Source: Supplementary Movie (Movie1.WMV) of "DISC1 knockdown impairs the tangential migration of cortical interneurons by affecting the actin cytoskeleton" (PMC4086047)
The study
The authors ask what the protein DISC1 does in the migration of mouse cortical interneurons, which are born in the medial ganglionic eminence (MGE) and travel to the cortex, and they examine the actin and microtubule cytoskeleton of these cells.

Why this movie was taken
It is part of the basic description of actin in migrating interneurons; no DISC1 knockdown is mentioned for it. MGE cells from mouse embryos (feeder-layer cultures used E14.5 embryos) express actin-RFP (beta-actin fused to a red fluorescent protein) and are cultured on a layer of unlabelled cortical cells. Red reports total actin, both globular and filamentous; the authors take highly condensed red signal to be mainly filamentous actin. The feeder cells are not visible in this channel. The movie opens with a title card reading "Actin-RFP", followed by a single red-on-black panel. Frame interval, total duration and scale are not stated for the file, and no clock or scale bar is visible in the frames supplied.

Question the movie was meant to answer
Where is actin concentrated in an interneuron on the feeder layer, and how does its distribution change over time as the cell behaves?

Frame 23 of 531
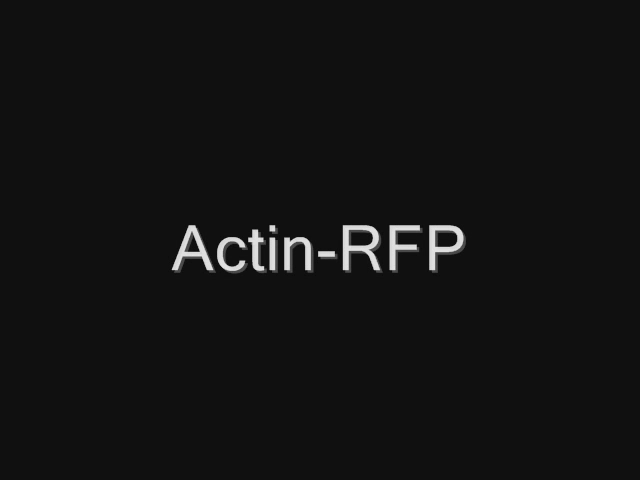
The system is a young cortical interneuron from the mouse medial ganglionic eminence, a cell that in the embryo must travel a long tangential route to the cortex. Here it crawls over unlabelled cortical cells, which supply adhesive and guidance cues but stay invisible. In other studies, such neurons extend a branched leading process tipped by growth cones, where actin polymerization drives filopodia and lamellipodia. A swelling carrying the centrosome and Golgi then advances into the process, and the nucleus follows in a jump, nucleokinesis. Microtubules and their motors pull from the front, while actomyosin contraction, often strongest behind the nucleus, squeezes it forward; the rear then retracts.

Actin-RFP joins the cell's own actin pool, so it reports monomers and filaments together. Dense signal probably marks filament-rich zones, although a thick soma can also look bright simply because it holds more volume. The movie therefore asks where actin condenses, at growth cones, branch points, swelling or rear, and whether that condensation precedes or follows each movement.

The cell's present state is still unknown: this frame is only the title card naming the probe, with no neuron shown, so its polarity, actin distribution and motility cannot yet be judged.

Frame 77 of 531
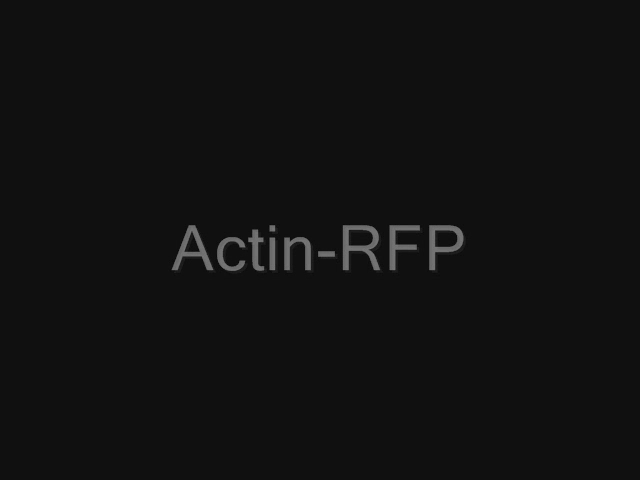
The interneuron has still not appeared, so nothing can be said yet about its actin, polarity or movement; the only change is the title fading out, which is editing and carries no information about actin-RFP levels or bleaching. No experimental time can be counted across this stretch either, so the cell's behaviour has to be timed from its first visible frame.

When the neuron does appear, the first thing to establish is which end leads, because the same actin condensation would mean different things in different places: at a process tip it would suggest protrusion driven by polymerization, while behind the nucleus it would suggest contraction with myosin II, which this probe does not report. Telling these apart will depend on whether the soma or the process moves afterward.

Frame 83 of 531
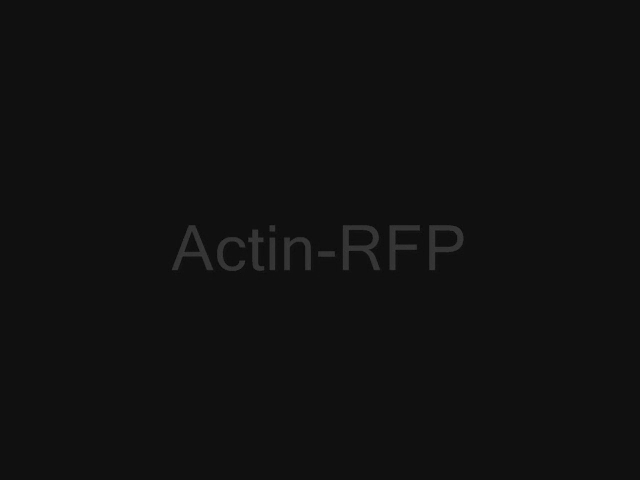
The interneuron is still out of view, with only the fading title on screen, so this interval adds no evidence about where its actin sits or how the cell moves.

One point is worth settling before the cell appears. Because actin-RFP is an added, fluorescent pool that mixes with the neuron's own beta-actin, a local rise in signal could come from new filament assembly, from existing filaments being drawn together by contraction, or simply from cytoplasm flowing into a thicker part of the cell. In neuronal growth cones, veil actin has an estimated half-life of 1–3 minutes, while filopodial bundles last considerably longer [PMC3281045]. A real condensation may therefore form and disperse quickly, or persist if bundled, while the cell's overall brightness stays about the same. A spot that brightens only as that region swells would be weaker evidence for filaments.

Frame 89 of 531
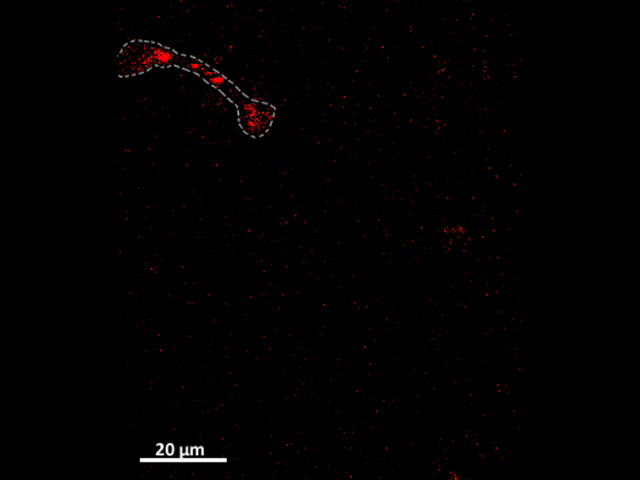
The interneuron appears for the first time, already polarized, with its actin gathered into discrete patches. A broad end, probably the soma and cut off by the edge of the field, gives rise to a single process about 25 µm long that widens to roughly 8 µm at its tip, probably a growth cone. The authors' dashed outline defines this shape, so fine filopodia could be missed.

Actin-RFP is densest where the process leaves the broad end, with two smaller patches along the shaft and scattered signal in the tip. Because the thin shaft's patches outshine much of the thicker soma, volume alone cannot explain them; they are probably filament-rich. The densest patch lies where, in other studies, the swelling forms ahead of the nucleus, so it may mark preparation for somal advance. One frame cannot show direction: which end moves next will test this polarity.

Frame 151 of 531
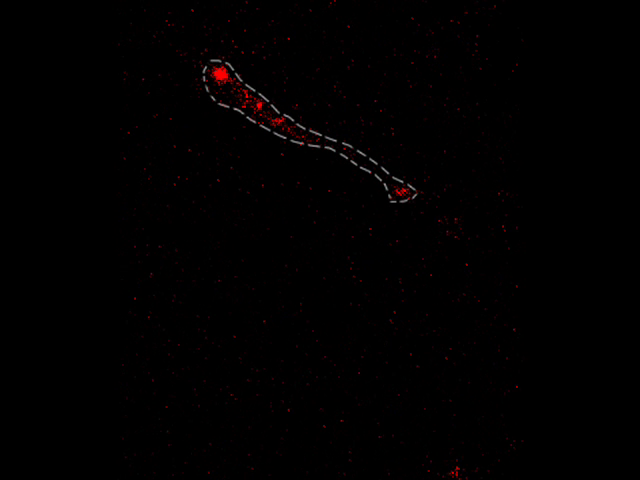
The interneuron migrates with its process leading, which confirms the polarity inferred earlier: the growth cone advances about 35 µm, while the rear lags at the field edge and then retracts about 20 µm over three successive images, the largest single pull being nearly 10 µm. This inchworm-like sequence, with the process stretching first and the body following, fits saltatory migration, though the nucleus itself is unmarked.

The densest actin changes place within the cell. It advances a few micrometres, then nearly pauses in the front half of the body while the tail tapers behind it. As the rear retracts, it splits into smaller patches at the back, and ends as one compact spot at the extreme rear. So the earlier reading of it as a purely forward structure needs revision. The body probably moved past this actin, or it reassembled behind; either way, actomyosin contraction could squeeze the soma forward, but myosin is not labelled. The smaller patches travel forward with the cell. Growth-cone actin rises and falls without matching the rear's intensity, so the cone can extend without large, lasting condensation.

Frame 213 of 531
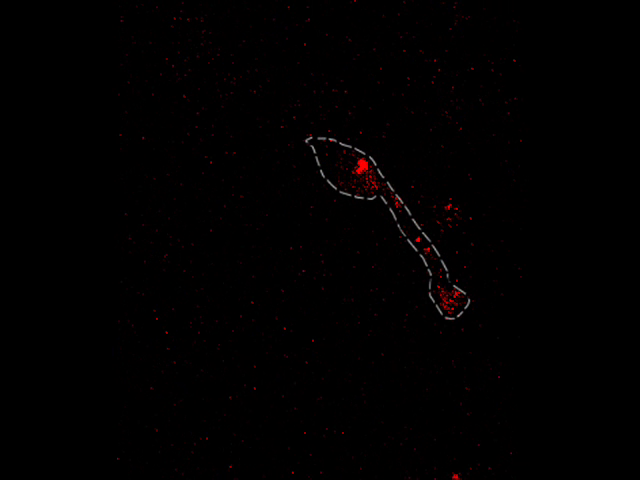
The interneuron completes another saltatory step, and its densest actin moves from the back of the cell body to the front. The soma bulges forward first while the old rear stays put and is drawn into a thin tail, probably still adhering to the feeder cells. As the bulge forms, the compact rear spot fades and the brightest actin appears about 9 µm ahead, within the bulge and then at its front, before the tail pulls in over the second half of the interval, by as much as 11 µm between images. The step thus begins with dense actin at the rear, but the tail holds little when it retracts. Patches at the back of the soma strengthen as the tail shortens, then fade, which fits transient contraction.

By the end, one compact spot sits near the base of the leading process and the rear is nearly empty. A spot at this position has advanced with the soma through the last several images, so it may be one structure moving with the body. Filaments ahead of the nucleus could help pull it, but neither nucleus nor myosin is labelled. The growth cone turns, broadens, retracts about 11 µm and re-extends, so it explores while the soma advances.

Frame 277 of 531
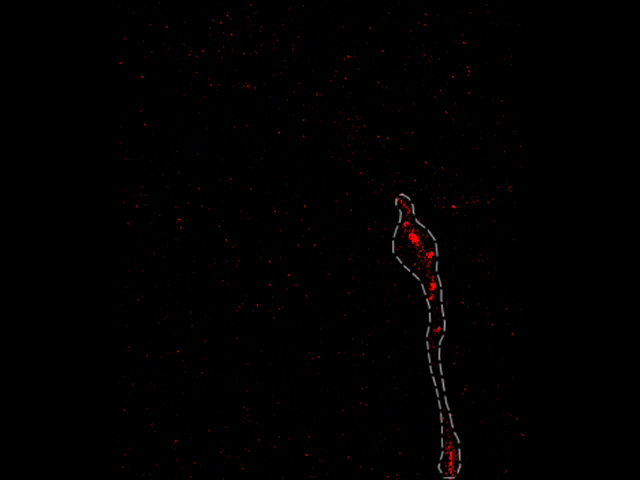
The interneuron makes another saltatory step, and its soma again overtakes the densest actin. At first the soma creeps forward with one dominant actin spot near the base of the leading process, while the growth cone swings round and extends. The spot then stalls as the body edges past it. In the fast jump that follows, soma and rear move together, and dense actin is split between the back half of the soma and a patch farther forward. The forward patch probably grew from weaker signal at the process base, so filaments may assemble ahead as the older condensation drops back, though patch identity is uncertain.

By the end, actin lines the axis from a constricted tail into the process base, consistent with both pulling and squeezing. Front-loaded actin is therefore one phase of the cycle rather than the cell's settled arrangement.

The leading process has lengthened markedly, so the tip outpaces the body. Growth-cone actin looks densest when the cone is narrow, perhaps partly through compaction.

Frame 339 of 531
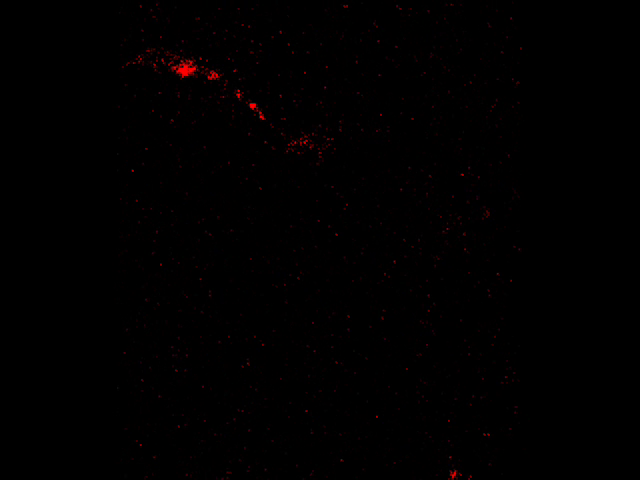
The interneuron pauses, then advances in two jumps, and its actin pattern changes with each phase. During the pause, a patch strengthens ahead in the leading process. In the first jump the rear moves about 10 µm, yet the dense actin shifts only about 2 µm and so comes to lie in the rear half of the soma, while the patches ahead persist, then weaken. This looks like actin being overtaken. It could also squeeze from behind, since in MGE interneurons F-actin and myosin II accumulate at the rear of the nucleus [PMC7490296], but myosin is unlabelled here. In the second jump, of about 9 µm, the dense actin moves along with the soma, and one compact spot then sits near the process base. Dense actin is front-loaded again as the step ends, by reassembly or by relocation. The growth cone has left view, so its role here is unknown.

The cell then appears back at its starting point because the movie repeats its first sequence, image for image, without the outline. This is neither a reversal nor independent confirmation. The repeated images show the cone extending and spreading its diffuse actin while the main condensation advances only a few micrometres, so protrusion comes before the body follows.

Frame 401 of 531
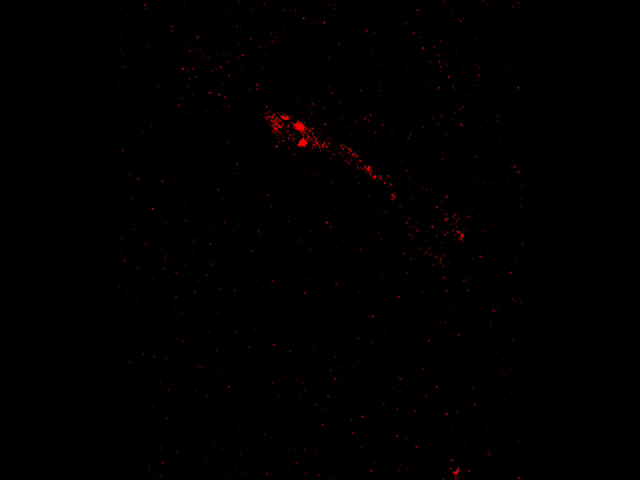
The interneuron begins no new cycle here: these are its first two steps shown again without the outline, so they refine those steps but are not a second trial. The growth cone extends while the main condensation nearly holds still, and the rear pulls in to leave dense actin at the back. The cone then advances about 20 µm as the soma bulges forward, surging first and slowing afterward, before it pulls back about 11 µm at the end.

Without the outline, the return of actin to the front looks less like one spot travelling through the soma. A weaker patch already lies ahead when the rear spot is brightest, and once that spot fades the brightest actin lies close to this patch, which favours strengthening in place. Next, several condensations occupy the bulging soma while a thin tail persists behind, and one at the process base then stays within about 2 µm as the soma and a second spot close on it. Such a spot could be a pulling anchor, probably with myosin II, or actin simply being overtaken. The tail's fading accompanies retraction of the rear.

The faint patch beside the cone was there before the cone arrived, so it need not be a branch.

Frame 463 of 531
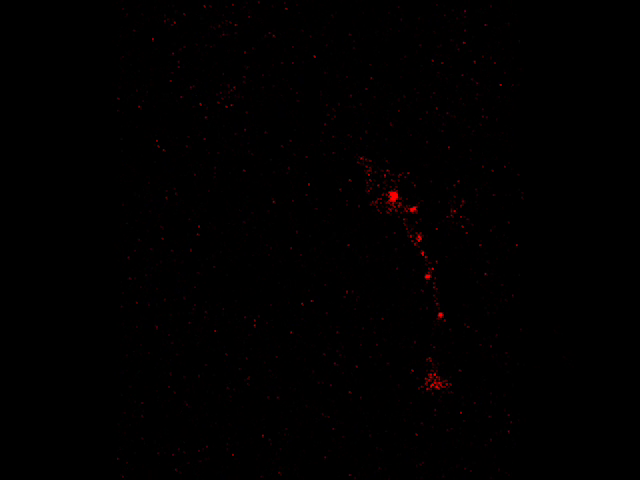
The interneuron, still in the repeated sequence, jumps once, then returns to reaching. Just before the jump, condensed actin rings a dim centre in the soma, probably cortex around the unmarked nucleus, while further actin gathers in a bulge of the leading process. The soma then moves rapidly into that region, its dense actin sitting toward the back and a thin tail trailing. This order suits a prepared swelling plus rear squeezing, though myosin remains unlabelled.

Afterward the soma creeps, its condensations consolidated into one main spot near its front, while the growth cone keeps advancing and curving. The stretched process becomes beaded with small actin patches, perhaps contractile or adhesive foci, although cytoplasm in varicosities is possible.

The patch beside the process remains ambiguous. Faint signal briefly links it to the process, and a spot condenses at its edge, shifts about 5 µm toward the soma and is then lost from that position. This would fit pruning of a competing branch, but the authors' outline of these same images leaves the patch outside the cell, and spot identity across frames is uncertain.

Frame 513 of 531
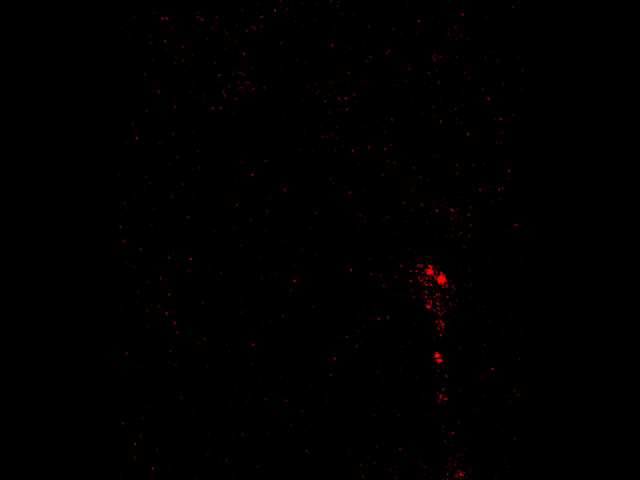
The interneuron, in the same repeated sequence, advances in two jumps, and in both the soma overtakes its dense actin. In the first, the rear moves about 8.5 µm while the main condensation shifts only about 2 µm, so actin that lay toward the front now lies at the back, and a patch at the process base brightens ahead of it. The soma then elongates into that region, so dense actin comes to lie within it, and a thin tail persists behind, probably still adhering to the feeder cells.

The second jump comes last: the tail pulls in about 13 µm and the soma rounds up, while its two dense spots advance only about 5 µm and so fall into its back half. Contraction there could squeeze it forward, though myosin is unlabelled. A patch farther along the process drifts about 2 µm before this jump and about 4 µm with it, compatible with an anchor that yields slightly. The growth cone narrows and brightens as it leaves view.

The patch beside the cell stays in place after the soma passes, which weakens the pruning interpretation; it may belong to another cell.

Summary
A migrating interneuron extends a leading process, then draws its soma forward and retracts its rear. This single MGE cell repeats that saltatory cycle, and its condensed actin shifts within it. The movie holds only 34 distinct images of the cell, with a 20 µm bar on the first and no clock, so distances are known but speeds are not. The cell appears by frame 89 with dense actin at the process base. By 151 the growth cone has advanced, the rear has retracted, and actin sits at the back. By 213 the soma has moved roughly 50 µm, with one spot again near its front. By 277 the soma has again overtaken its dense actin and the process has lengthened. Two more jumps follow, after which the rear has travelled at least 90 µm in all. From frame 319 the same images repeat without the outline, so frames 319–531 are not independent evidence. Rear contraction and forward pulling both fit, but myosin and the nucleus are unlabelled.

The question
The movie answers this partly. Condensed actin lies mainly in or near the soma, with smaller patches along the process and mostly diffuse signal in the growth cone, which brightens when narrow. Between jumps the densest actin usually sits toward the front of the soma; during and after a jump it is often toward the back. In several jumps the rear moved 8–11 µm while the densest spot moved only 2–3 µm, so much of this shift is the soma overtaking its actin. At one jump, near frame 307, the spot moved with the soma. In MGE interneurons elsewhere, F-actin accumulates behind the nucleus before it moves [PMC7490296]; that order is not resolved here, because the nucleus is unmarked and each jump falls between images. Whether some actin also moves or reassembles, and what it causes, stays open. There is one cell and no volume marker. A fixed spot where the cone exits had faded before the cone arrived, so it does not explain the cone's late brightening.

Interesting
First, patches ahead of the soma can stay nearly still as the body approaches. One at the process base stayed within about 2 µm across five images (frames 163–193). Another, about 9 µm ahead of the soma's edge in frame 513, moved about 2.5 µm while the densest spot behind moved about 12 µm (first pass, frames 294–312). They could be adhesive or contractile anchors; in cerebellar granule neurons the soma slides past adhesions [PMC4289176]. I am moderately sure they hold still, but unsure of their function. Imaging paxillin and myosin II, then cutting the process at a patch, would test this.

Second, the soma often holds two compact spots (frames 401 and 513) rather than an even cortex. They could be actin around the centrosome or Golgi, or cortex flanking the nucleus. My confidence in any identity is low. Centrosome, Golgi and nuclear markers, with a filament-specific probe, would separate these.

Third, the cell appears to turn by swinging one growth cone, with only a brief fork in its outline near frame 132, whereas such interneurons often split their growth cones or form side branches [PMC7642122]. Steering without lasting branches is possible, but faint branches could be missed, so confidence is low. A membrane label in many cells, with a local guidance cue, would test it.

